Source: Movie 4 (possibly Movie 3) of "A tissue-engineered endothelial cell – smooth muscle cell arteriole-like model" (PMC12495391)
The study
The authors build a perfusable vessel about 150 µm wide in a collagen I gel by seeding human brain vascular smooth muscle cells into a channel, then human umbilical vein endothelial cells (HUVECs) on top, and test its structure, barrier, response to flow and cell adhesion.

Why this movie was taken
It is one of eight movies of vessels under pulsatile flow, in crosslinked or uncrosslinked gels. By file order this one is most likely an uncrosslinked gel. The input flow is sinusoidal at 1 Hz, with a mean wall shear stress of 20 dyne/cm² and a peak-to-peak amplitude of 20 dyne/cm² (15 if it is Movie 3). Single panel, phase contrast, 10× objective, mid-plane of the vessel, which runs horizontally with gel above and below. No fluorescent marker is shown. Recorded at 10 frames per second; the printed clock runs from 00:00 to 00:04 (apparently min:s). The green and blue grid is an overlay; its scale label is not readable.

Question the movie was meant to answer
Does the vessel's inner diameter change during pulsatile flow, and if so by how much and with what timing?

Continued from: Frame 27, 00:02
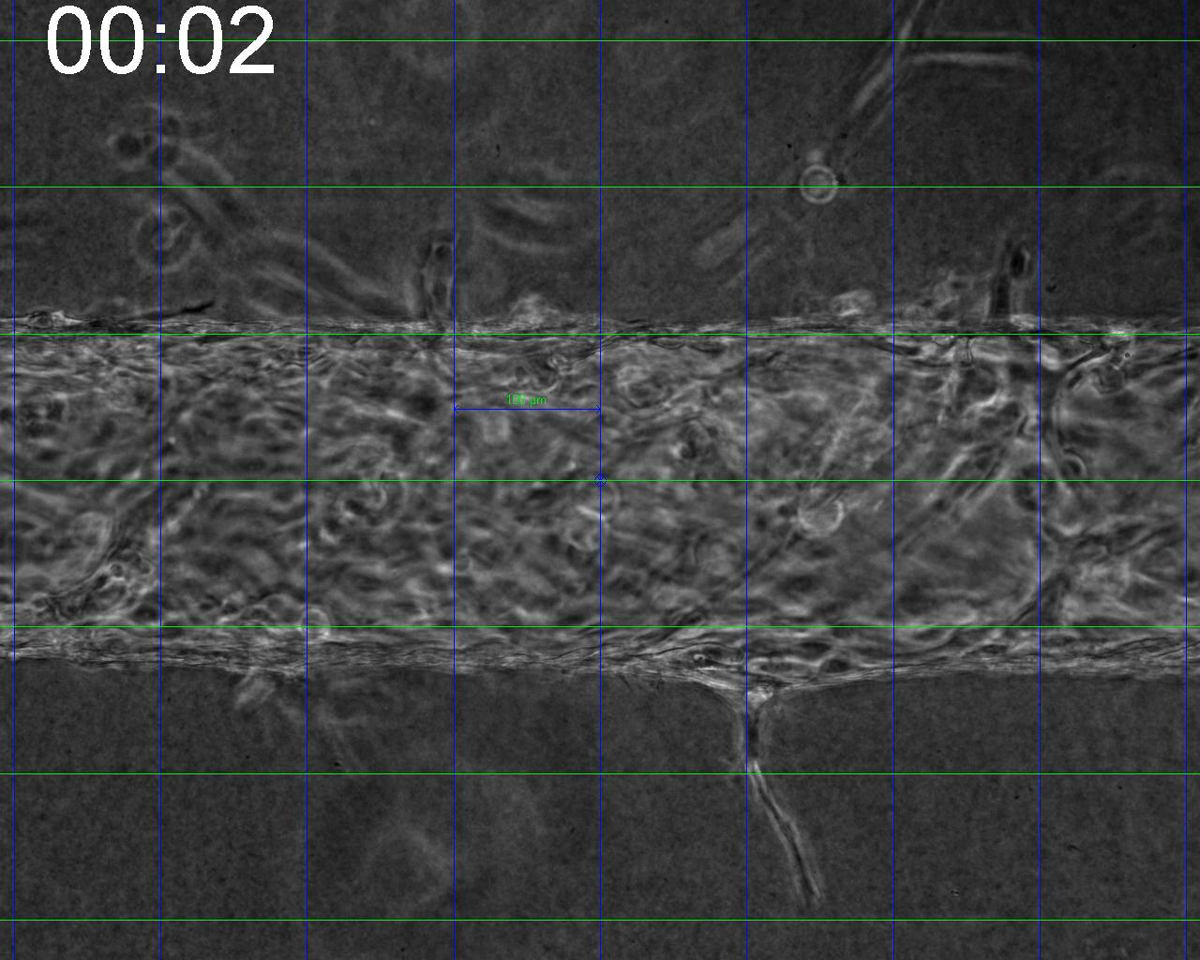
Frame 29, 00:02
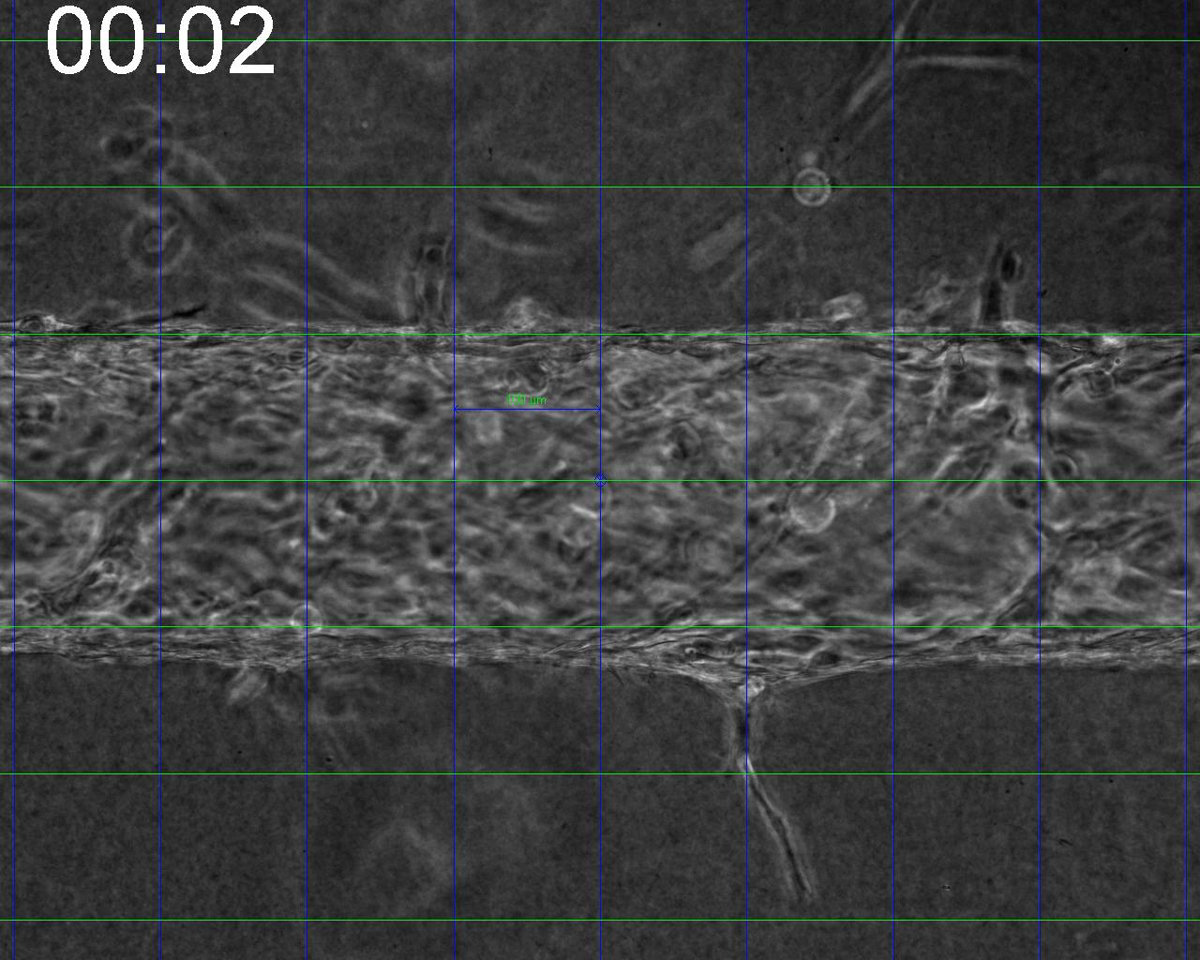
The vessel is nearing the end of its third recoil. Both walls move toward the lumen, and wall-to-wall width falls by roughly another 4%, to about 230 µm. The last step is smaller than the one before, but axial sliding shrinks with it, so this probably reflects a shorter gap between frames rather than braking. Losses in this beat now nearly match the roughly 15% gained, so cells and collagen have again given back most of their stretch elastically, with little sign of creep over three beats. The low point is not yet certain.

The lower wall moves in about twice as far as the upper one. Either the gel beneath is softer or the whole vessel shifts slightly sideways. The sprout's base again moves inward further than its tip, so the collagen between them re-expands late in recoil, as in the second beat.

Many cells or fibres in the edge-on wall run lengthwise. In other work, HUVECs align with flow and across cyclic stretch, both lengthwise here (PMC4941569), although U2OS cells on soft collagen gels aligned along the stretch instead (PMC3933569). If some of these are smooth muscle, which normally wraps arterioles circumferentially, they would probably be poorly placed to constrict the lumen.

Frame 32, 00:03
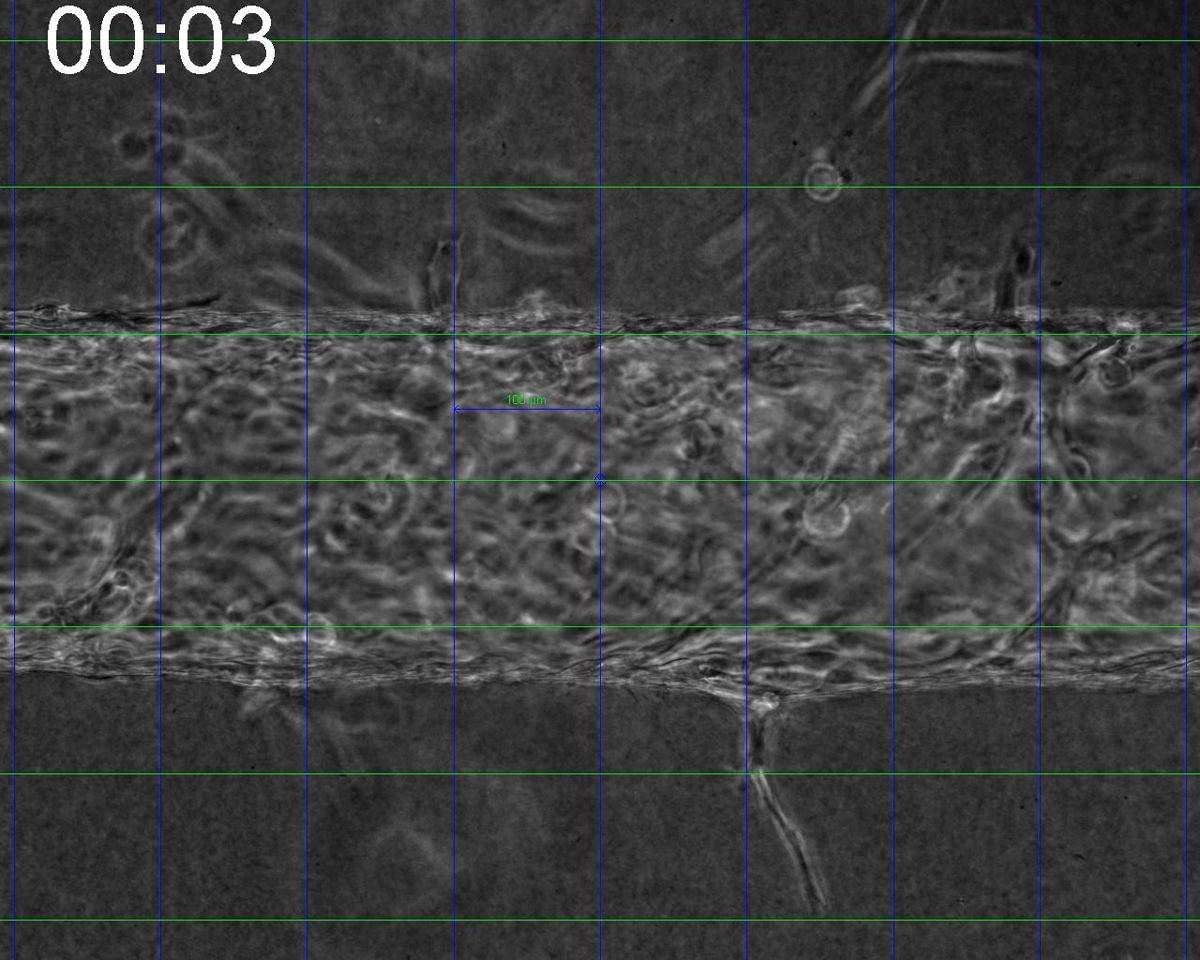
The vessel has reached its third low point and begun a fourth distension, about one second after the last turnaround. The walls close by another 1%, to about 227 µm, part only slightly at first, then open sharply in the last tenth of a second. Wall-to-wall width ends about 11% above the low, near 253 µm across the outer walls. A third steep upstroke makes a real feature of loading more likely, either a non-sinusoidal pressure pulse or a wall that yields easily when narrow. It remains too fast for smooth muscle relaxation.

The lower wall moves outward almost twice as far as the upper, mirroring the uneven recoil. The gel below is therefore probably softer, although a sideways shift in each beat could contribute.

The sprout stays anchored, its base moving outward nearly half again as far as its tip, so the collagen between them is compressed. The rounded cell in the upper gel moves about half as far as its wall. Axial sliding again starts small and becomes large only with the rapid opening. For the same width, cells sit several micrometres further back along the axis than they did during recoil, so axial motion still lags.

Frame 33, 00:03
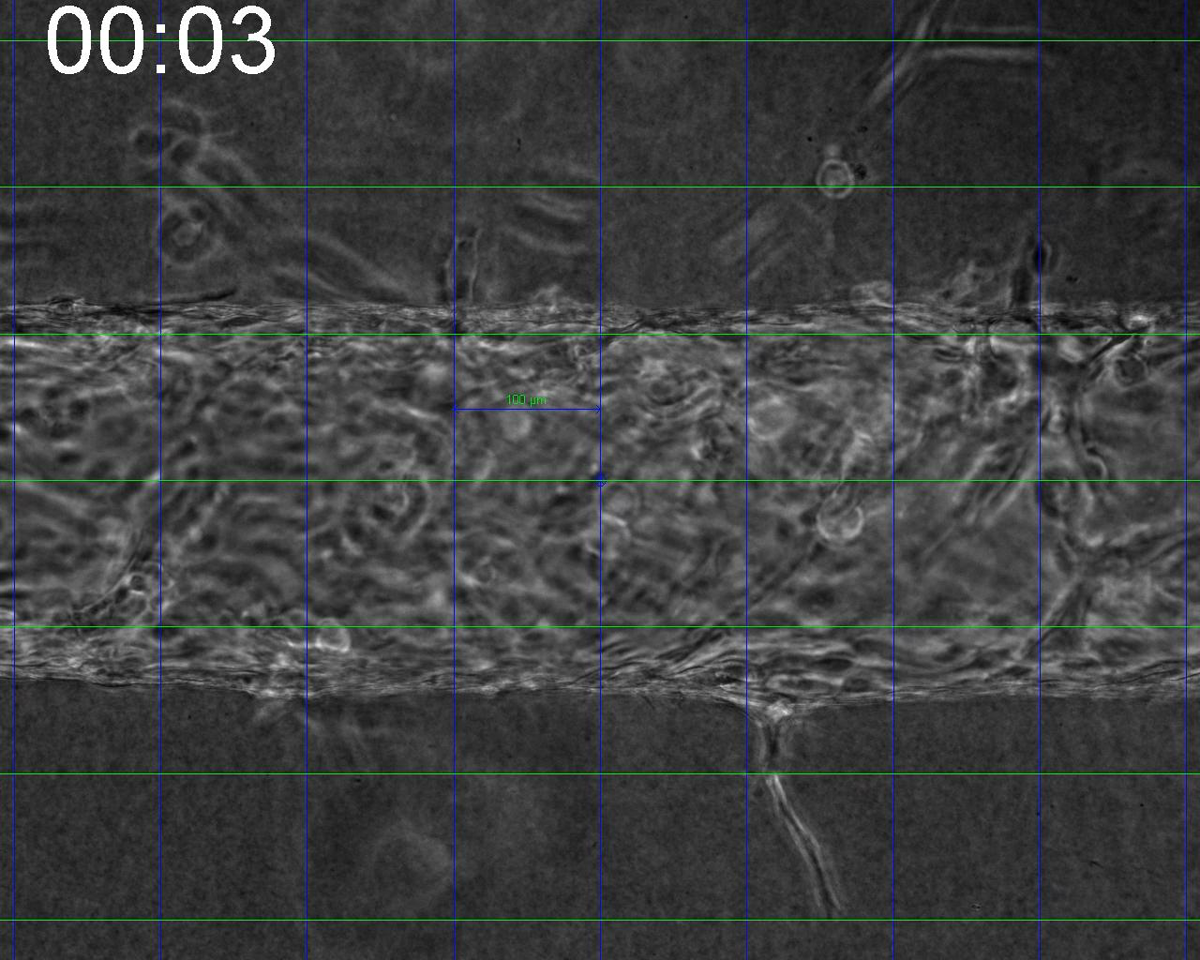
The vessel is still distending in its fourth beat, but more slowly than in the preceding upstroke: both walls move outward and wall-to-wall width grows by roughly another 4%, about 10 µm. With the earlier 11%, this nearly matches the previous two beats, so cells and collagen still yield passively by a similar amount, with no visible stiffening or fatigue. Whether this is the peak is not yet clear.

Wall and gel cells slide along the axis by about 10 µm, roughly one and a half times the lower wall's outward movement and three times the upper's. Widely separated cells shift by similar distances, so the construct is mainly carried along rather than stretched lengthwise. The cells' cyclic strain is therefore probably mostly circumferential.

The sprout's base moves outward somewhat further than its tip, again compressing the collagen between them, while the rounded cell in the upper gel moves about two-thirds as far as its wall. The pale round body returns near the anchored cell for a fourth beat, as expected if the wall moves through focus.

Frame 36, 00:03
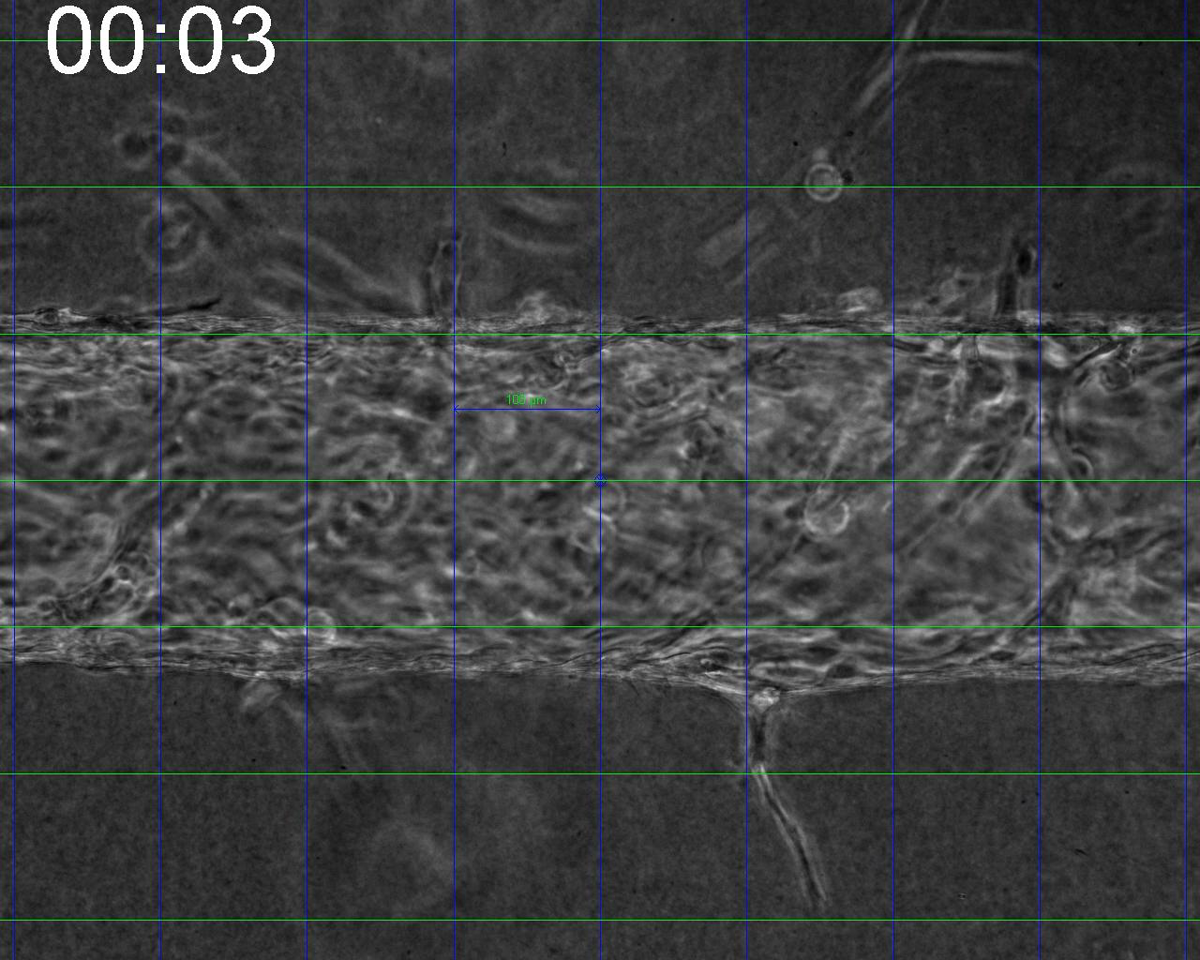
The vessel has passed its fourth peak and is recoiling. After staying near its widest for about a tenth of a second, both walls move toward the lumen, and wall-to-wall width falls by roughly 7%, from about 263 to 245 µm. That is about half of this beat's gain and close to earlier beats. Cells and collagen therefore still appear to unload elastically, with no visible fatigue and no need for smooth muscle contraction.

The two tenths of a second after the pause contribute similar amounts of narrowing, slightly more in the first. Along the axis, however, wall and gel cells creep about 2 µm further forward during the pause, then slide back by about 12 µm at a steady rate. This again supports axial motion lagging diameter, perhaps because the whole gel unloads more slowly.

The sprout stays anchored, its base retreating further than its tip as the compressed collagen re-expands. The rounded cell in the upper gel moves inward a little under half as far as its wall.

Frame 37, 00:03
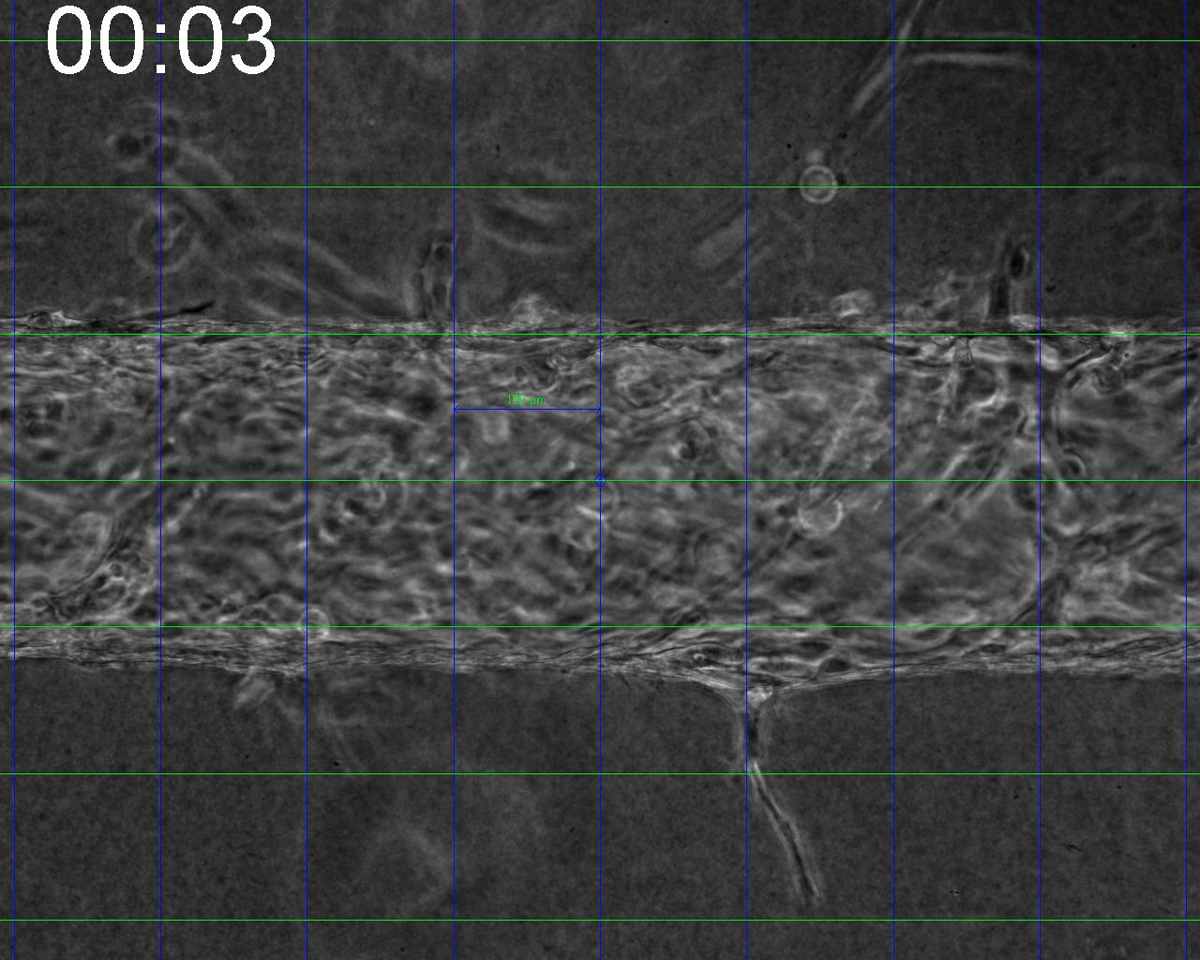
The vessel is still recoiling in its fourth beat: both walls move toward the lumen and wall-to-wall width falls by roughly another 3%, from about 245 to 238 µm. About 70% of this beat's stretch has now been returned, much as at this stage of the second and third beats, so cells and collagen still appear to unload elastically, without visible fatigue or active constriction.

The lower wall again moves in further than the upper, and further on both sides of the sprout than at its base. This repeated unevenness fits tethering by the sprout. Wall and gel cells also slide back along the axis by about 4–5 µm.

A swing of about 16% per beat is large; arterioles in living tissue are generally thought to pulsate much less. This wall probably relies on soft collagen, without the elastin and circumferential, contracted smooth muscle that stiffen a native arteriole.

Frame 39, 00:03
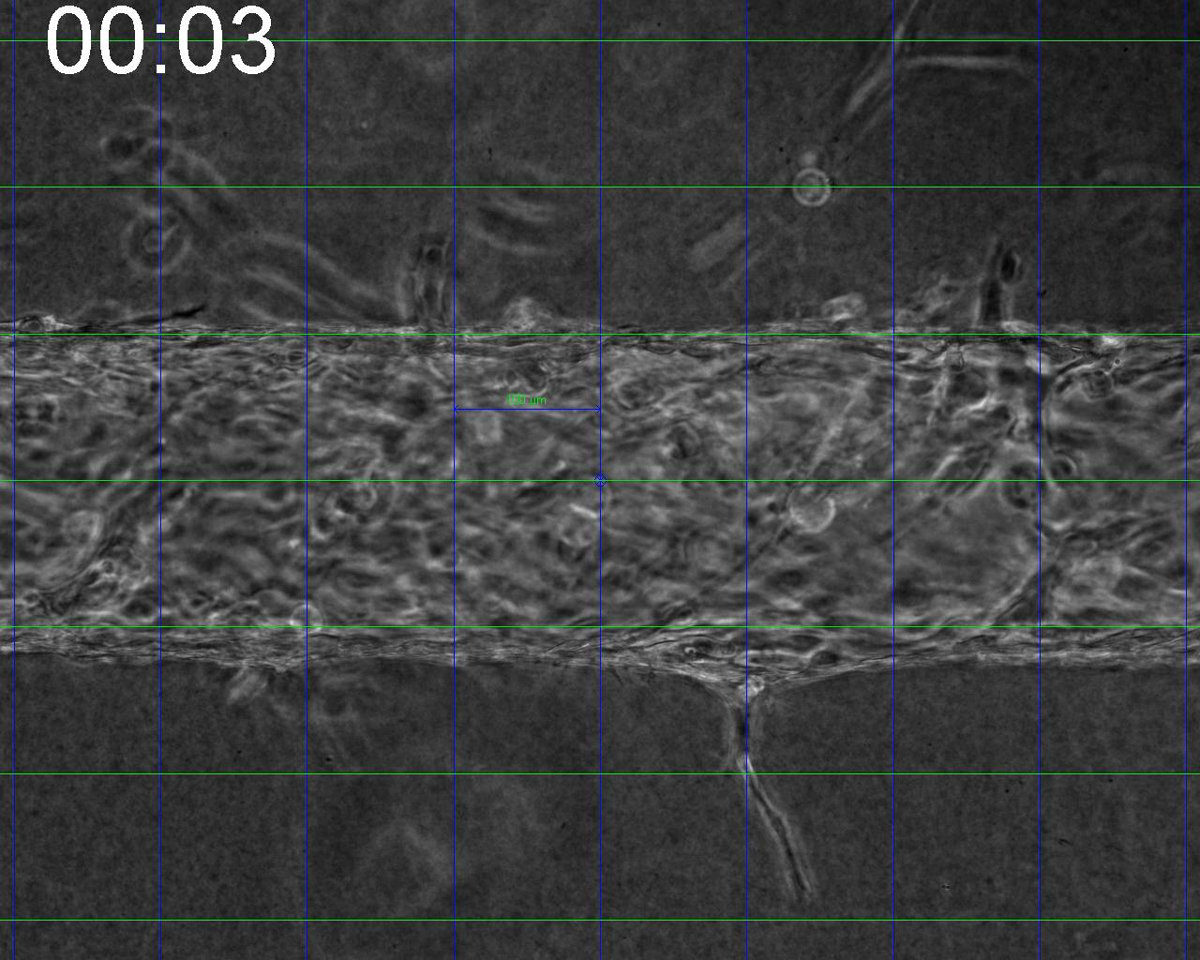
The vessel is nearing the end of its fourth recoil: both walls move toward the lumen, and wall-to-wall width falls by roughly another 4%, or 8–9 µm, to about 229 µm. This brings it back close to the lows of earlier beats, well below its first-frame width, so cells and collagen have returned nearly all of a fourth stretch, with no clear creep or fatigue. The first step is smaller than the second in both width and axial sliding, so uneven frame spacing is a likelier cause than a change of speed. The low point is not yet certain.

A shape has now repeated over several beats: most opening takes about two tenths of a second, while closing takes about five. Slow recoil could reflect fluid seeping back into compressed collagen, but the pump's real pressure waveform could explain it equally well.

The lower wall again moves in about twice as far as the upper, and the sprout's base retreats further than its tip, so the collagen below re-expands. Wall and gel cells slide back along the axis by about 5–6 µm, and the longer process beside the anchored cell sharpens again.

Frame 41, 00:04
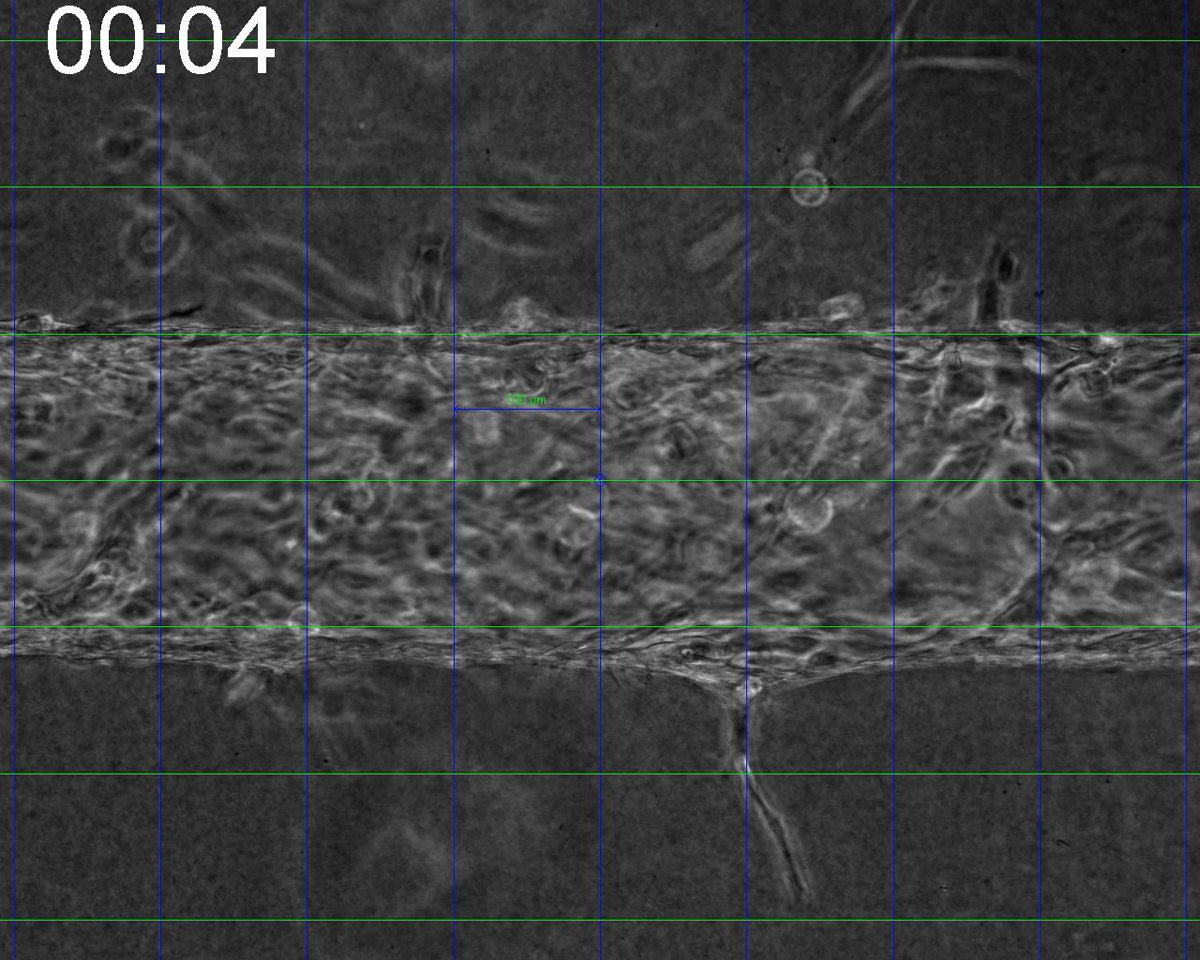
The vessel has reached its fourth low point and started a fifth distension. The walls first close by roughly another 2%, to about 225 µm, the narrowest so far, then part by slightly more, so wall-to-wall width ends about 2 µm wider than it began, near 231 µm. The turnaround again comes about one second after the last. That fits cells and collagen passively following the 1 Hz pulse, with no visible creep over four cycles. The opening is still gentle, and a fifth steep upstroke has not been seen. No hold at the narrowest is evident this time, because one frame falls almost exactly on the low. Earlier beats were sampled on either side of it, so they probably narrowed as much without being caught.

The width and the sprout's base return past where they began, but wall and gel cells recover only part of their backward slide and remain about 2 µm behind. The shift is small, but it supports axial motion lagging diameter, probably because the whole gel responds more slowly than the wall. The sprout and the rounded cell over the lumen stay anchored.

